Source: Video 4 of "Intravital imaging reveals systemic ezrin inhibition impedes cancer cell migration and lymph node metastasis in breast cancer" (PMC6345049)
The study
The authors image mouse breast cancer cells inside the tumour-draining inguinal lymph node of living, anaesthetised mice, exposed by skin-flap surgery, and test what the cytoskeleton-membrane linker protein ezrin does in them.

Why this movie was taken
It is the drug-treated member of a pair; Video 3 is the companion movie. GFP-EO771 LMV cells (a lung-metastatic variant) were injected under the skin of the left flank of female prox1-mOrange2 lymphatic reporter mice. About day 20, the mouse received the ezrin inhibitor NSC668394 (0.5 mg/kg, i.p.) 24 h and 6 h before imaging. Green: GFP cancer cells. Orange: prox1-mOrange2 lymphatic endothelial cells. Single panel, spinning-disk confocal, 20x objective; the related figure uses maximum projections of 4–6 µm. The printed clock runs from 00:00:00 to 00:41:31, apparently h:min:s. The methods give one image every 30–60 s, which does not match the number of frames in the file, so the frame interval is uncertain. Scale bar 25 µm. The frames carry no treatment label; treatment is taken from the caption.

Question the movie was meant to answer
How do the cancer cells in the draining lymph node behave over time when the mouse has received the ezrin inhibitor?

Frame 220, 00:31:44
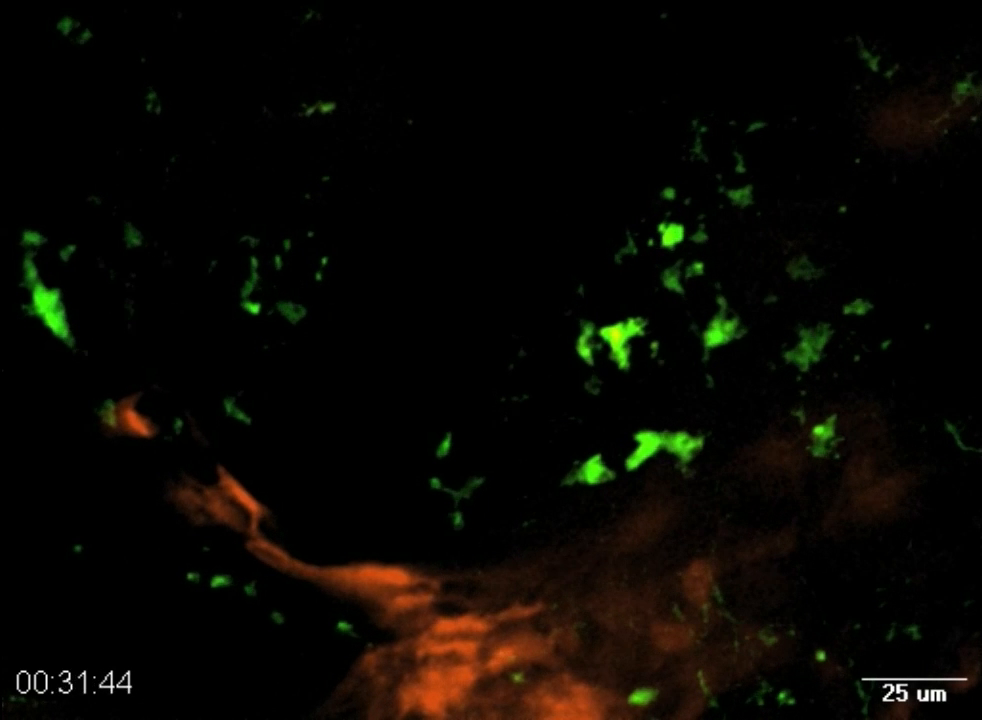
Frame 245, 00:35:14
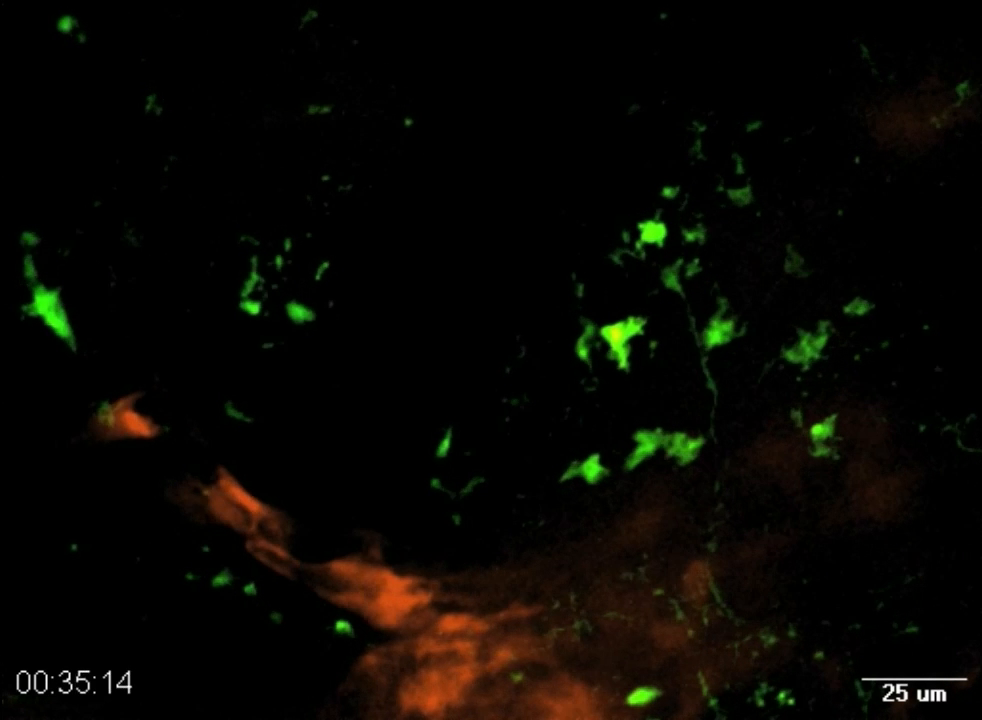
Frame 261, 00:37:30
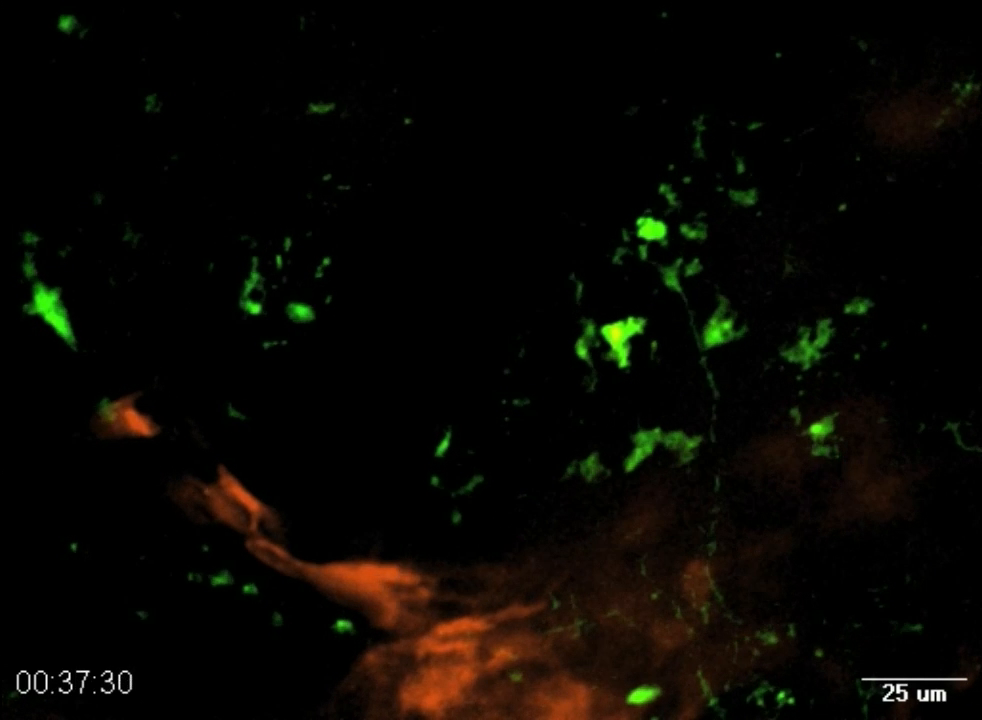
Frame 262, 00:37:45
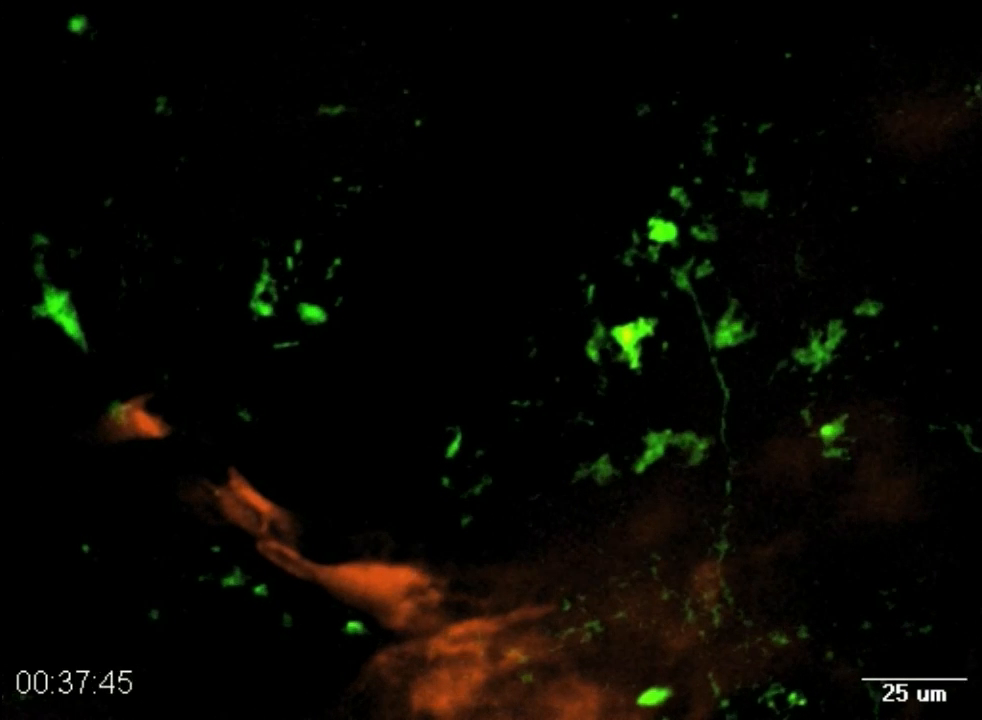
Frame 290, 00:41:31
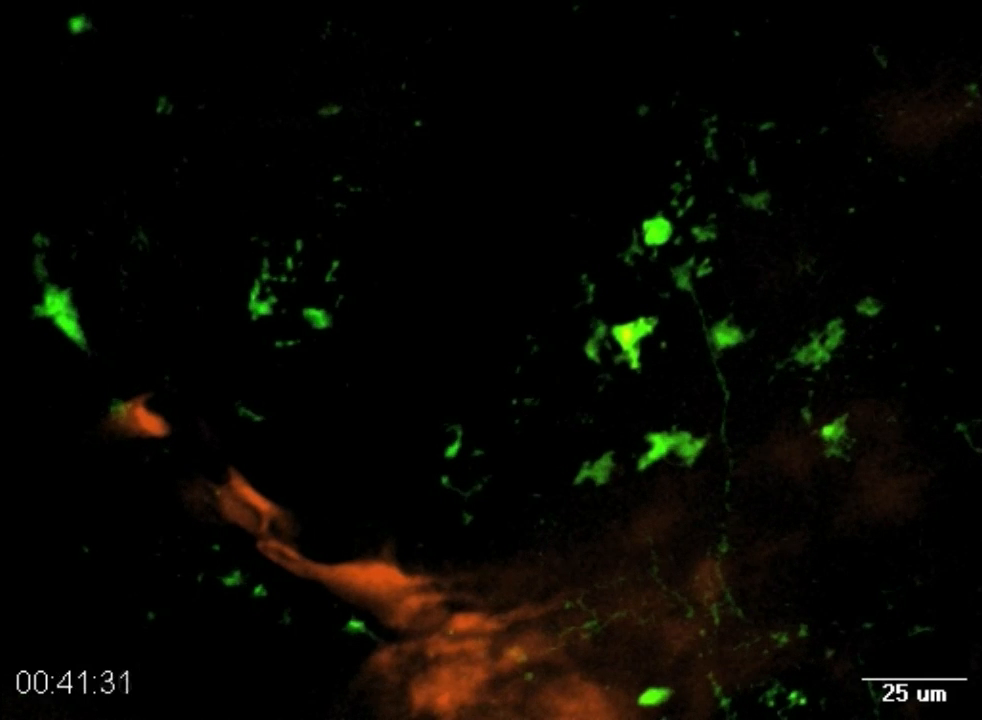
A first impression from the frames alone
A long, thin GFP-positive thread links the node tissue to the sinus and has no explanation in the background. Seen: a thread appears on one fixed path in short pieces from about 00:26 to 00:30, is clear by 00:35:14, and is traceable for roughly 85 µm at 00:37:45 to 00:38:00. It moves with the tissue in the sideways step. It is far longer than any cell body here. Inference: it appears too fast for outgrowth, so a pre-existing structure probably came into focus. It could be a very long tumour-cell process or tunnelling-type bridge, a trail left near the travelling cell, a nerve or stromal process, or a reticular fibre whose conduit holds soluble tumour GFP. Established: node conduits carry small lymph-borne proteins from the sinus into the tissue. GFP filling would make a tumour-derived protein visible inside node plumbing.

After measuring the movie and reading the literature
Hidden glowing thread drifts into focus in node
In one movie of a tumour-draining lymph node, one stationary green thread about 85 micrometres long and about 1 micrometre wide, running from a small green cell body to the node's lymph-filled rim, most likely comes into view because the focus shifts onto it rather than because it grows; whether it is a cell's arm or a fibre of the node stained with tumour protein cannot be told from this movie.

This is one thread in one movie of one node. No z-stack, cell, matrix or nerve label exists, so its identity is untested and the focus explanation is inferred.

The thread is real. In the last 29 usable frames it runs about 84 µm from a small tapered green body, past cells at the sinus margin, into the lymphatic lining. A path search can invent lines from bright specks, so I ran the same search at 17 shifted positions: none came near it (at most 49% of the length above threshold, against 97%). Its apparent width, about 1.3 µm, is close to the optical limit.

The first reader was probably right that it did not grow. Faint pieces lie on the final path from about frame 90-108, well before frame 207, and wax and wane without a travelling tip. The upper and lower halves flicker together. In frames 170-260, three of ten other features rise with them and two fall; in frames 262-289, five rise and four fall. At one sideways step of the tissue five of six segments jump in contrast. That pattern fits movement in depth onto an existing structure. It is not uniform: five of ten features did not follow in the first window, the left lining sharpened while the sinus lining blurred, and the lowest segment did not jump. After frame 262 its beads stay put, and it is not the travelling cell's trail.

I cannot decide what it is. The taper and branched end suggest a process of a green cell, but that body dims when the thread brightens, so the join may be overlap in projection. Green does not prove tumour cell: host cells in the node take up tumour fluorescent protein. The equal rival is the node's conduit system. In E0771-GFP draining nodes, GFP outside germinal centres was associated with collagen and elastin conduits, and long conduits descend from the sinus at follicle edges. Against it, only one long line is lit.

The one companion node movie shows none by eye, where an added copy is visible; sampled culture frames show only short tails and bridges. A single pair says nothing about the inhibitor.

The paper prints the upper thread in Fig. 3a, unmarked; passages read do not mention it. The practical lesson, for this movie, is that some green objects appear or fade because of depth. A z-stack with collagen and macrophage labels, or bleaching a stretch, would settle identity.

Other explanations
(b) Reticular fibre/conduit with tumour-derived GFP, about 40%. For: in E0771-GFP draining inguinal nodes GFP outside germinal centres was associated with collagen I and elastin conduits; long conduits descend from the subcapsular sinus at follicle edges and are rare in follicles; reported diameter 1-2 µm; the thread is static. Against: apparent taper from a cell body, only one long line lit, sinus lumen not visibly green. Not tested: no matrix signal.
(c) Nerve fibre, about 7%. For: nodes are reported as innervated (abstracts only). Against: no neuronal label; hue like GFP objects in tissue.
(d) Nanotube or microtube bridge between two cells: counted inside (a). Length and width ranges fit; no partner cell identified at the lower end.
(e) Autofluorescence, chance alignment or other, about 8%. Against alignment: 0 of 17 shifted paths match. Against autofluorescence, weakly: red/green 0.36-0.42 in dark tissue, inside the 0.28-0.62 of nearby GFP objects. For: the sinus part is redder (0.80), confounded by orange endothelium, and blue/green 0.32-0.36 is above most cell bodies (0.21-0.25).
(f) Rapid outgrowth, about 4%: no moving tip, scattered first pieces, in-step flicker.
(g) Trail of the travelling cell, about 1%: ends on a separate, non-moving body.

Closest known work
Nearest: PMC8995528 (opened in passages). Same: E0771-GFP tumour, draining inguinal node, day 21; GFP on follicular dendritic cells and, outside germinal centres, associated with collagen I and elastin conduits. Differs: conduit evidence from stained tissue; no live single thread in passages read; parental line, no inhibitor. What is left as new: only a live view of one such thread-like structure, if it is a conduit at all.
PMC6922347 (opened in passages): long conduits descending from the sinus at follicle edges. Differs: perfused tracer, no tumour.
PMC4358226 (opened in passages): tumour-derived tdTomato captured by sinus macrophages and deposited on non-moving, dendritic-shaped follicular dendritic cells. No long thread in passages read.
PMC6930078 (opened in passages): GFP melanoma and 4T1 cells contacting sinus macrophages. No long thread in passages read.
PMC7226329 (opened in passages): review of tumour nanotubes/microtubes; dimensions fit; no node example in passages read.
PMC3365896 (not opened, abstract): sinus macrophages have long processes. PMC13278325 (not opened, abstract): sensory fibres in breast-tumour-draining nodes.

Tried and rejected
Growth: no moving tip. Trail of the travelling cell. Gain change at frame 262: the bright cell went from 93.0 to 87.0 while most of the thread rose. Repeated frames: 168 unique timepoints; correlations hold on unique frames. Path-search bias: tested with 17 optimised control paths, none match; the earlier +40 px control was not optimised and is weaker.
Went against my reading: top body falls as the thread rises; half of the features in frames 170-260 do not follow it; left lining sharpens; lowest segment does not jump; thread redder in the sinus.
Unusable: ridge-length filter fails its injection test; width near the resolution limit; colour weak because of chroma compression and display clipping. A check failed on an import.

